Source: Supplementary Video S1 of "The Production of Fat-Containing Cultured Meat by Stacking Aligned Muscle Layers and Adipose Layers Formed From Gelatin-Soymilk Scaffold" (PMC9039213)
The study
The authors make a thin edible scaffold from gelatin and soymilk (the GS scaffold), crosslink it, and grow mouse C2C12 myoblasts (muscle precursor cells) or mouse 3T3-L1 pre-adipocytes on it, as material for cultured meat. C2C12 cells are grown for about 2 days, then switched to differentiation medium (2% horse serum, 100 nM dexamethasone) for up to 14 days.

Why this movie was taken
It is part of the assessment of how far the C2C12 cells mature on the scaffold. It is a single bright-field microscope view of C2C12-derived cells on the GS scaffold while electrical stimulation is applied. There is no fluorescent marker or stain. The exact day of differentiation, stimulation settings, frame interval and scale are not given, and there is no clock or scale bar in the frames shown. Neither the paper nor any label identifies the individual structures in view, including the granular bright areas.

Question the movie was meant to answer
How, if at all, do the differentiated cells on the scaffold behave under electrical stimulation?

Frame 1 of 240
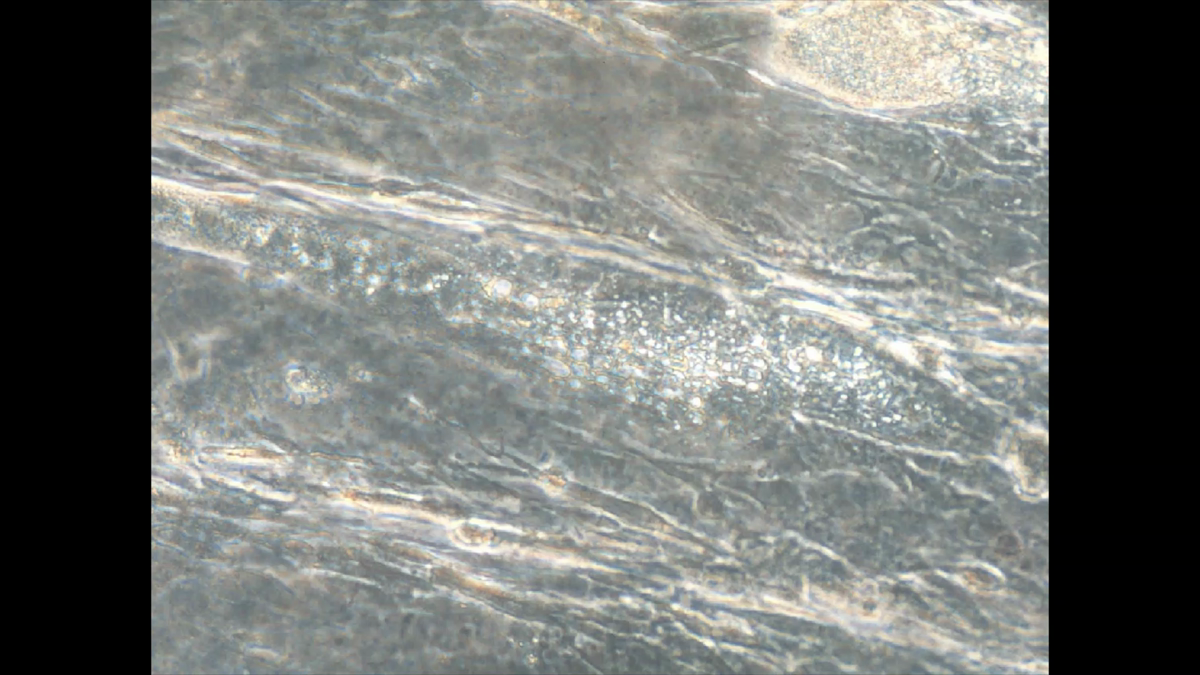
C2C12 myoblasts that leave the cell cycle in low-serum medium align and fuse into multinucleated myotubes, and the long, roughly parallel bands crossing this gelatin–soymilk scaffold are probably such myotubes with unfused, spindle-shaped cells among them. Without a stain, neither fusion nor sarcomeres can be confirmed, and no cross-striation is resolved here. The shared orientation does suggest that the cells have elongated and aligned.

A broad, tapering body runs between two of these bands, packed with refractile granules. It could be a swollen or vacuolated myotube, with vesicles or lipid droplets bending the light, but scaffold material or a degenerating cell could look similar. A second, finely granular mass lies beside the upper bands.

In mature muscle cells generally, a field pulse depolarizes the membrane, voltage-sensing Cav1.1 opens RyR1 on the sarcoplasmic reticulum, and released calcium lets myosin pull on actin; SERCA then pumps calcium back and the cell relaxes. Stimulation therefore tests whether that whole chain has been assembled. A contracting cell should shorten repeatedly and drag its granules and attached neighbours, with recoil through the soft scaffold.

One still frame cannot show whether the cells are resting or contracting, so it serves only as a positional reference.

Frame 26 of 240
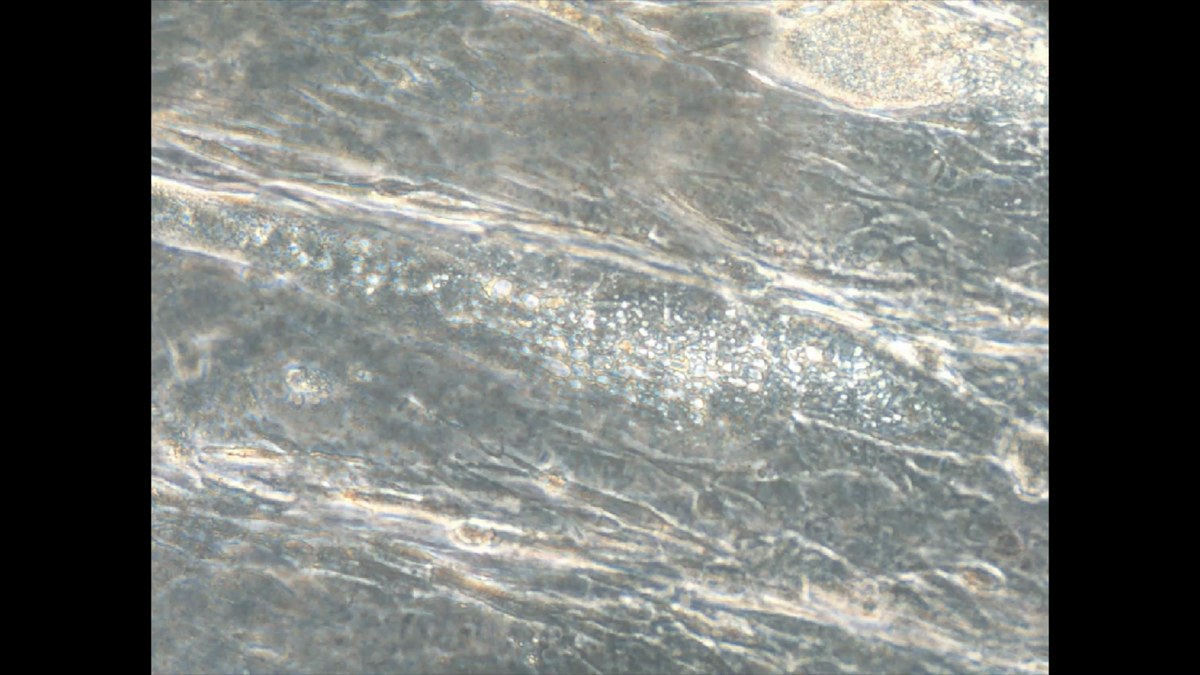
The granular body is already making a very small local movement, while the cells around it hold still. Along the lower margin of its crowded middle, a few granules slide along the body's axis and slightly toward that edge by about a quarter of a granule's width. Granules in the narrow end, which runs out of the field, creep outward by less than that. The bands below, the small separate cluster beneath the body and the finely granular mass keep their places, so drift of the whole culture is not the cause.

A graded shift along the axis, with neighbours fixed, would suit weak tension from a few sarcomeres in a strip of cytoplasm along that margin. Passive cytoplasmic flow could look the same at this size. There is no twitch of the whole body, and the probable myotubes elsewhere do not shorten. The pulses may not have begun, the stimulus may be below threshold for those cells, or their calcium release and sarcomeres may be immature.

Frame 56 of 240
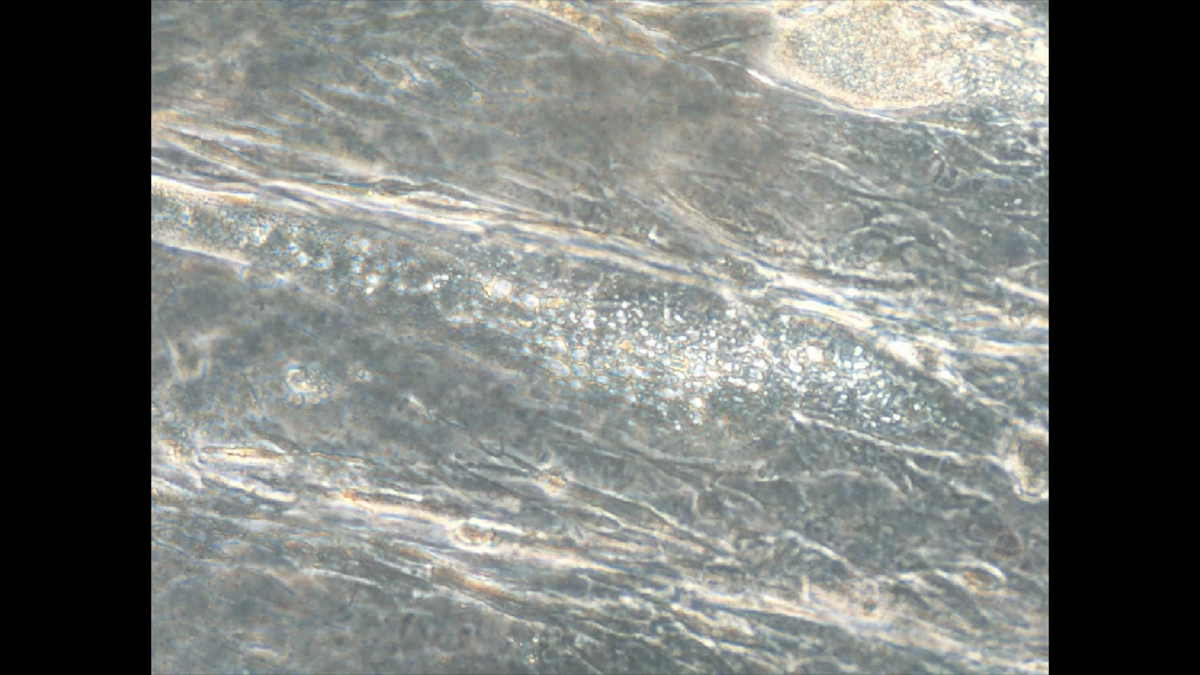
The small movement at the body's lower margin reverses: granules that had slid about a quarter of a granule's width reach their furthest point early in this interval and return most of the way by its end. An out-and-back path along the same axis is what a weak local contraction and its elastic recoil would give, so this now looks more active than passive, although it is small and happens only once.

Elsewhere the body begins to load slowly. Granules in the narrow end creep a little further outward, and those on the two sides of the tapered end start to approach each other by a fraction of a granule's width. The bands beyond the body stay put, so no large twitch occurs.

Slow creep is not what a single field pulse normally evokes, because a pulse-triggered twitch rises fast. Low-level calcium or resting cross-bridge tension could produce it. The unchanged outline argues against swelling or blebbing from membrane damage.

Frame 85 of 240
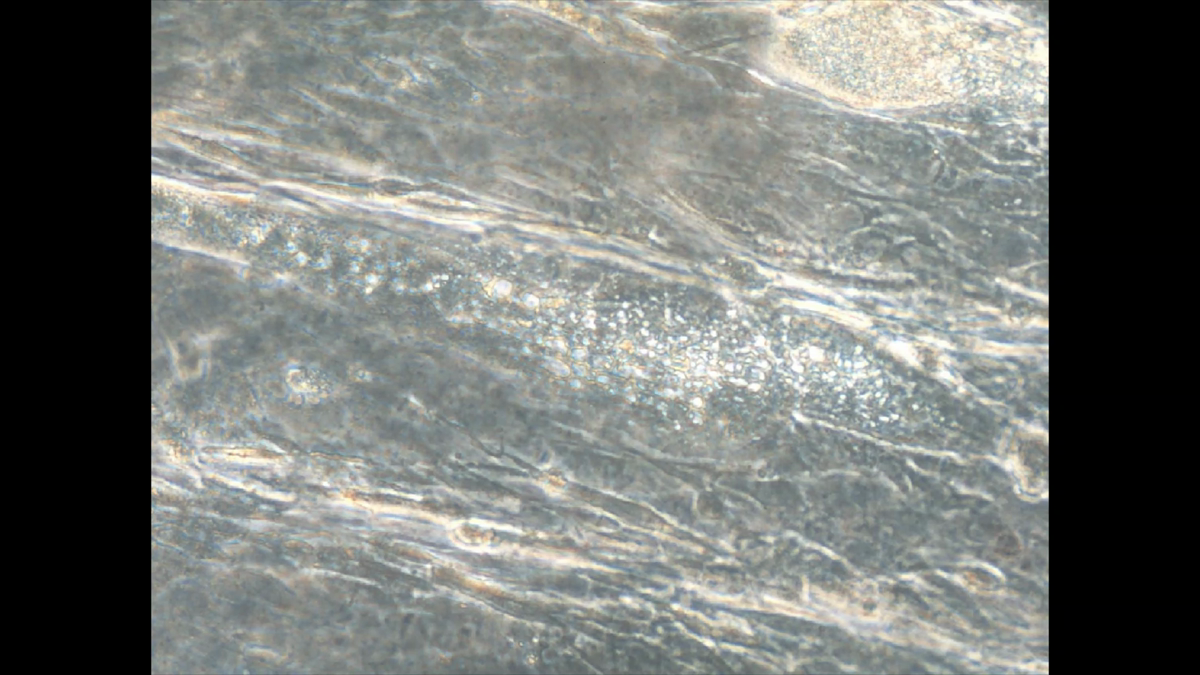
The tapered end of the granular body starts to contract. Granules on either side of one short zone there slide toward each other along the axis, by about half a granule's width on the crowded-middle side and somewhat less on the tip side, with most of the change in the second half of the interval. Locally the cytoplasm shortens by about 7%. Movement from both sides toward one place is the signature of internal shortening, and neither drift nor a focus change would produce it.

This makes it likely that the body is a myotube with working sarcomeres in this segment, probably switched on by rising calcium that lets myosin reach actin, although calcium is not reported here. The rest of the body is still slack enough to be pulled.

The narrow end separately keeps creeping outward, as if something at or beyond the edge of the field were pulling it. The strands and the thin process beside the body barely move, and the lower bands stay still. The slow build-up does not look like an all-at-once response to one pulse.

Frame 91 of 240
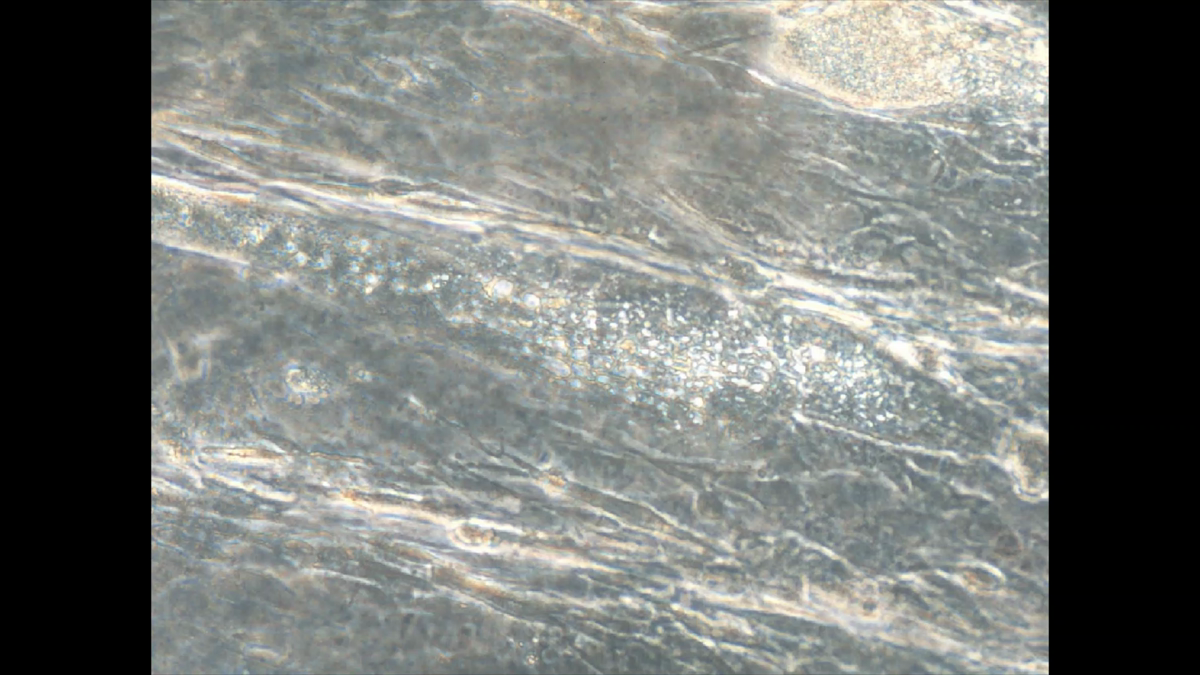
The tapered end now contracts abruptly. Granules on both sides of the shortening zone are drawn almost a full granule's width from their starting places, and the local shortening rises from about 7% to about 11% in only six frames. Granules well into the crowded middle follow toward the tapered end, while those near the tip are pulled the other way, so passive cytoplasm on each side is being stretched by an active segment between them.

This is the steep part of a contraction, probably where calcium release has become self-reinforcing and many cross-bridges engage together. The fast rise after a slow ramp suggests a threshold was crossed. Loose granules jostling would not converge on one place in order.

The thin process attached at the lower edge is tugged very slightly, and the lower bands stay still, so most of the force is spent inside the body. Because only one segment is active, this does not yet look like the simultaneous activation of a whole cell by a field pulse.

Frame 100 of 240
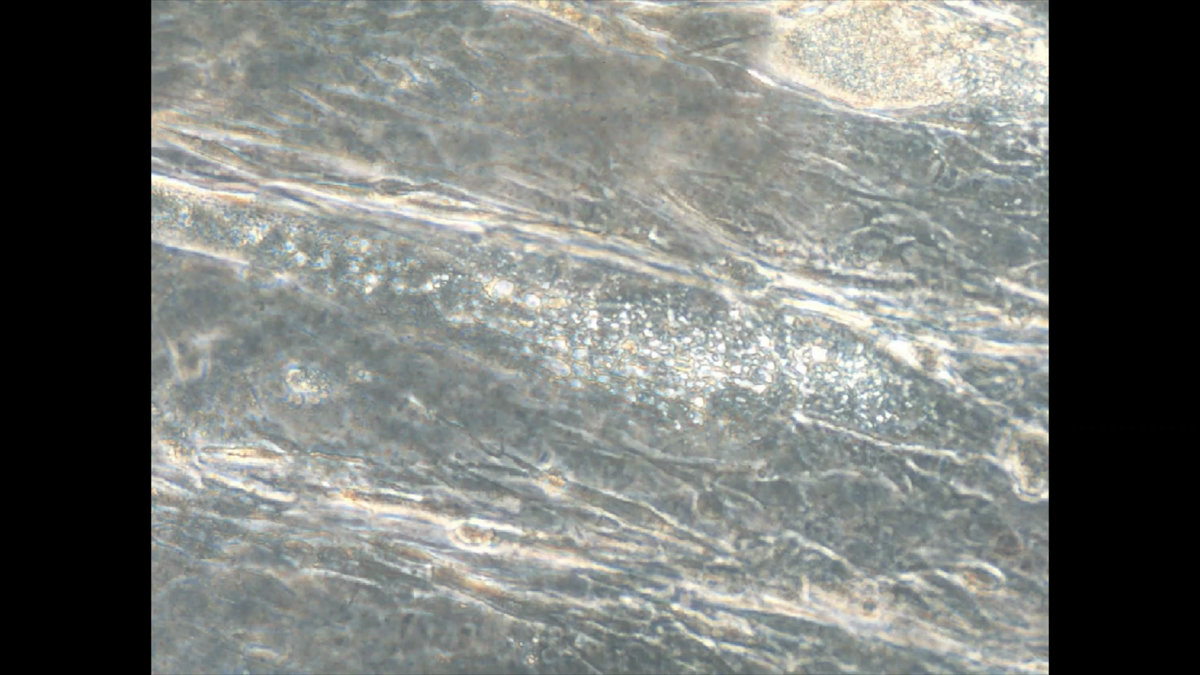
The contraction of the tapered end reaches its peak. The cytoplasm there is shortened by about 12%, granules on its inner side have moved slightly more than a granule's width toward it, and the crowded middle is dragged the same way by an amount that falls off with distance. Near the tip, the cytoplasm is stretched by several percent. The body also widens slightly at the contracted zone, as expected when cytoplasm of constant volume shortens along its axis.

That pattern, with an active zone and stretched segments in series on both sides, means that sarcomeres are working in one part of the cell while the rest is still relaxed. In an evenly activated myotube, all segments would shorten together.

The neighbours now feel it slightly. The strands beside the zone are pushed outward and the thin process is pulled, each by a small fraction of a granule's width, while the lower bands and the finely granular mass stay still. The contraction is real, but nothing here ties its timing to a pulse.

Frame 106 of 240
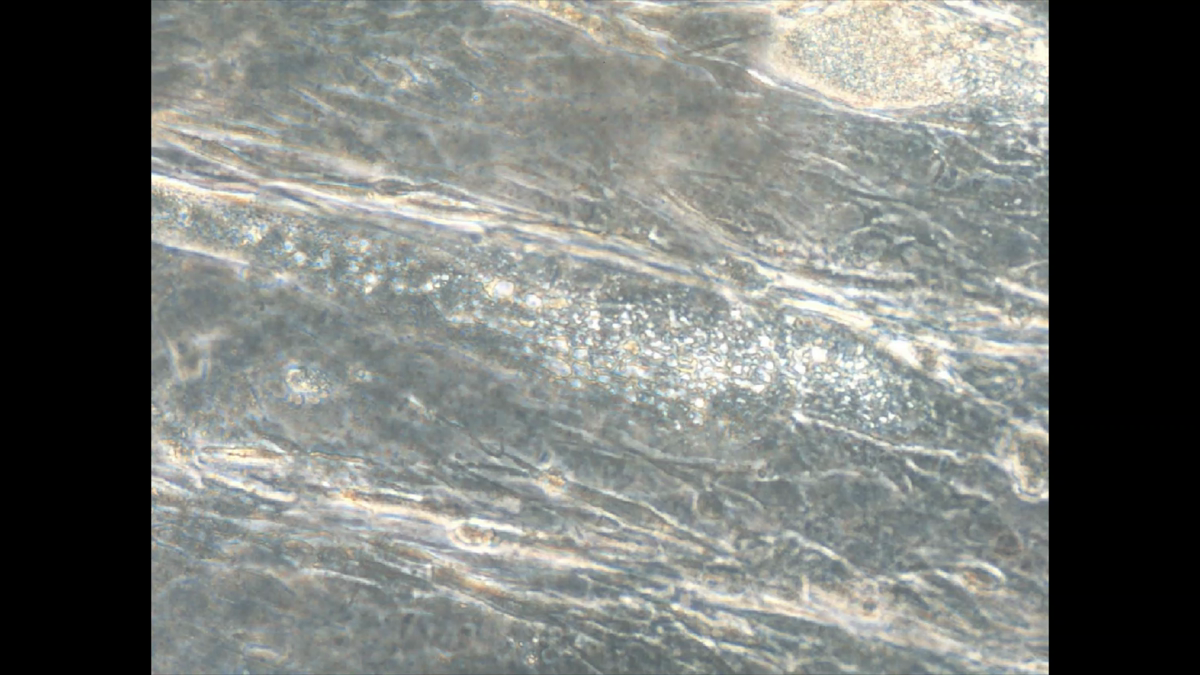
The contraction is beginning to travel. Where it started, in the tapered end, the cytoplasm has begun to lengthen again, while the shortening spreads in both directions: granules nearer the tip move further inward, and those in the neighbouring part of the crowded middle reach more than a granule's width of displacement. One contracted zone is splitting into two fronts that move apart.

A spreading front means that each segment activates the next. A wave of calcium-induced calcium release along the sarcoplasmic reticulum is the likeliest carrier, since a propagated action potential should be far faster: in cultured rat myotubes, spikes spread at 150–200 cm/s (PMC5095645), which would activate the whole cell within one frame at any ordinary filming speed. Pull transmitted from one segment to the next could also help.

The narrow end is still being drawn outward and its strands are tugged slightly with it. The lower bands do not respond.

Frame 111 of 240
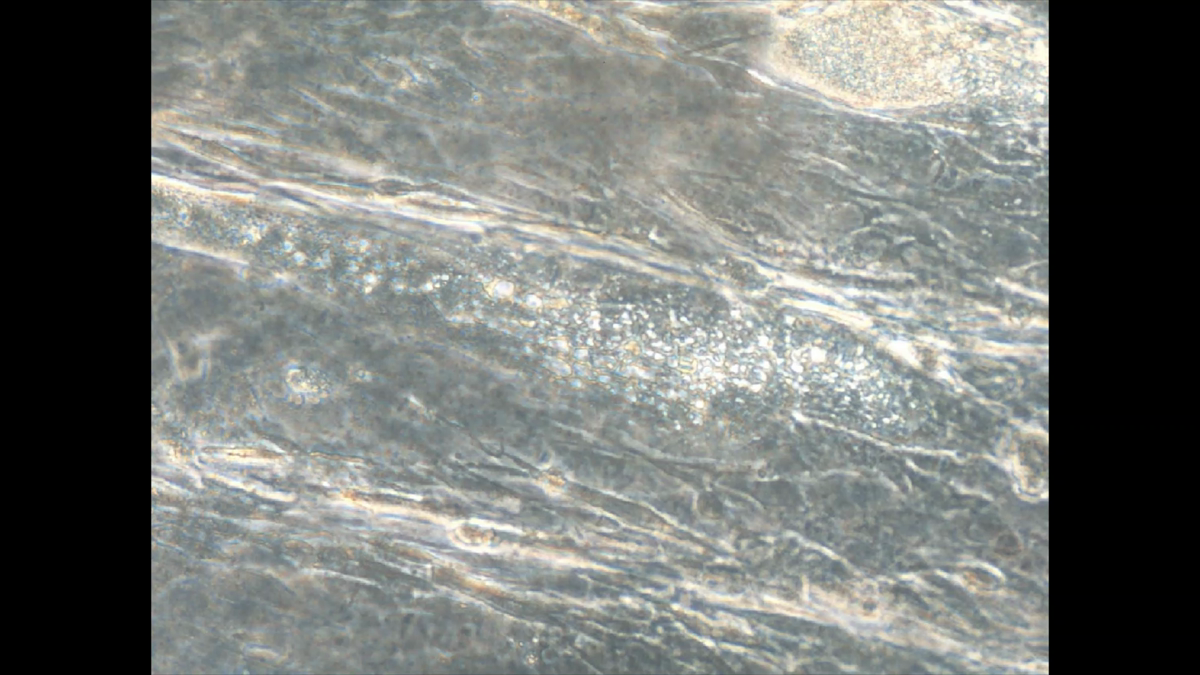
The first segment relaxes quickly while its neighbours contract. In about five frames the zone where contraction began recovers most of its length, and the granules that had converged there move apart again. One contracted front now lies closer to the tip, and the other has entered the crowded middle, where granules ahead of it are still being pulled toward it by about a granule's width.

Fast re-lengthening needs cross-bridges to detach, which probably means SERCA has cleared calcium locally, and it is helped by the pull of the two active zones on either side. Recovery behind an advancing front is the mark of a travelling wave of contraction and relaxation, and it rules out granules that simply settled.

The strands beside the body and the thin process are moving back toward their places. The lower bands stay still, so this is one cell's activity and not a shared response of the culture.

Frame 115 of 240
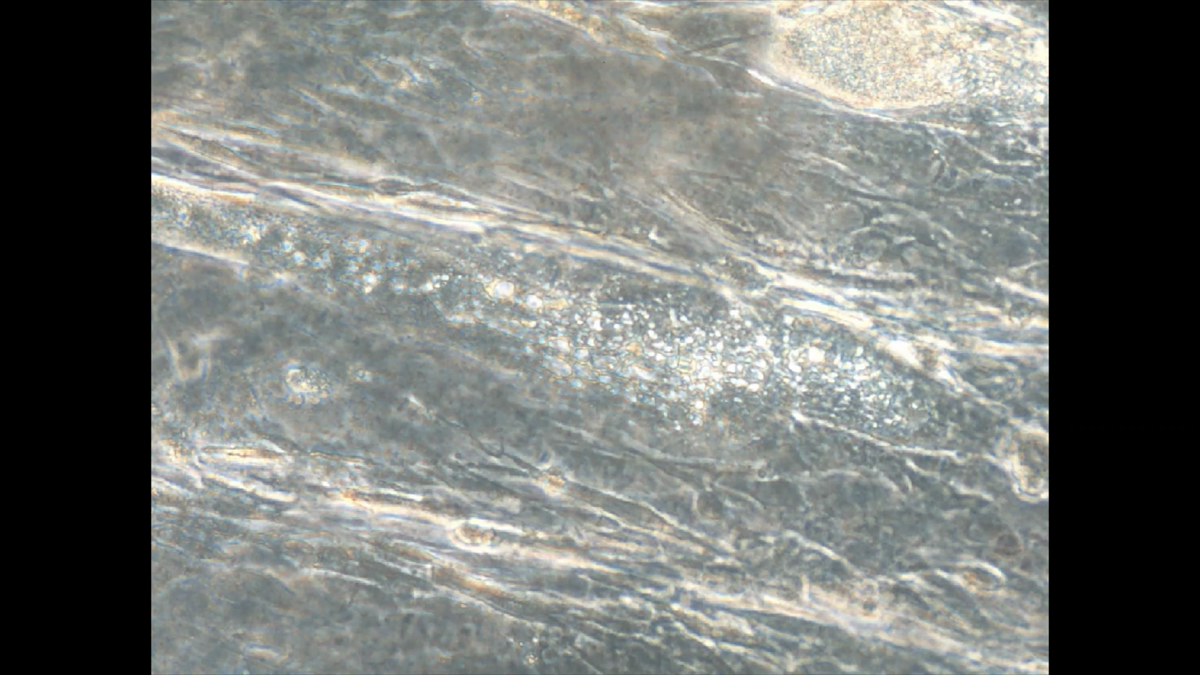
The contraction front moves deeper into the crowded middle, and the segment where it began is now stretched slightly past its resting length. Granules the front has passed are sliding back toward and beyond their old positions, while those ahead are still pulled toward it by about a granule's width. The second front keeps advancing toward the tip.

The overshoot has a simple mechanical cause: a segment that has just relaxed lies between two contracting ones, so both pull on it. It shows that the segments are coupled in series and that the relaxed one has little remaining cross-bridge tension. It also shows that force passes along the body instead of being lost in soft cytoplasm.

At the same time the narrow end remains drawn outward, as though another zone were active at or beyond the field's edge. The lower bands stay still, so stimulation is not visibly driving them.

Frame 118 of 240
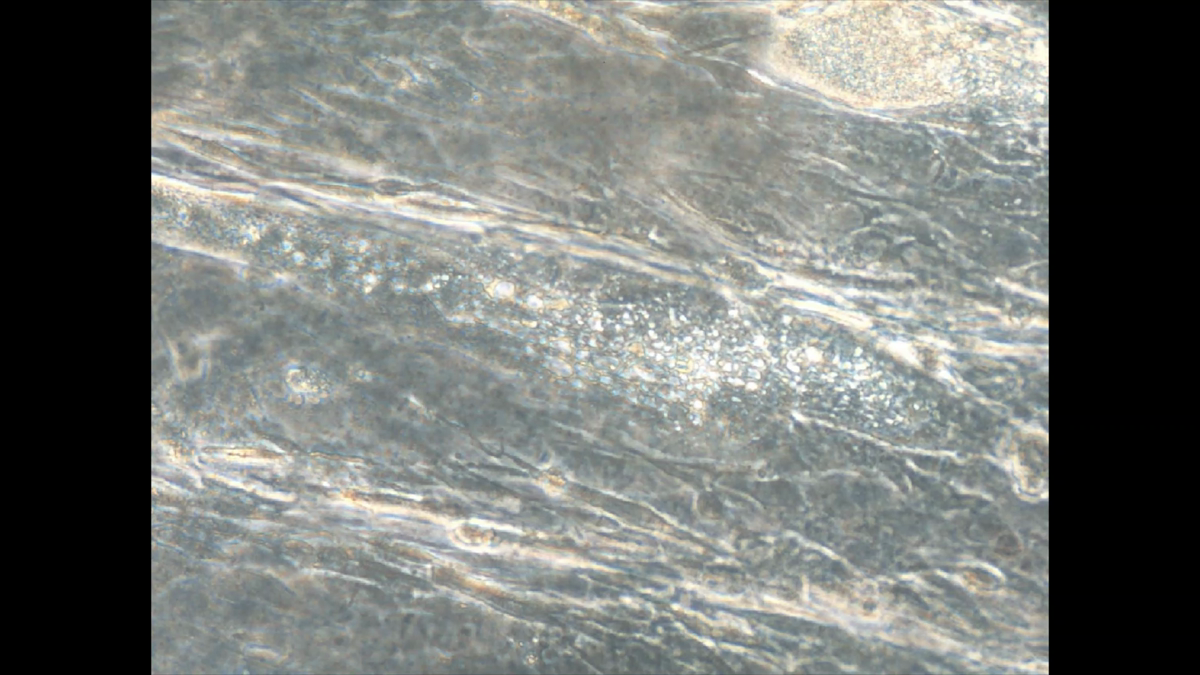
Both contraction fronts keep travelling in this short interval. In the crowded middle, granules close to the tapered end are returning while those further along are still pulled forward by about a granule's width, so the turning point between advance and return has shifted along the cell. The other front is close to the tip, where the granules it has passed are sliding back outward.

The segment left between the fronts is stretched by a few percent and shows no second contraction. Muscle cells cannot be re-excited while calcium stores or release channels recover, so a refractory zone behind each front would keep the wave moving outward only. That is an inference, because neither calcium nor voltage is reported.

A wave of this kind requires release sites and sarcomeres along much of the body. It does not require a pulse for each segment, and none can be assigned here.

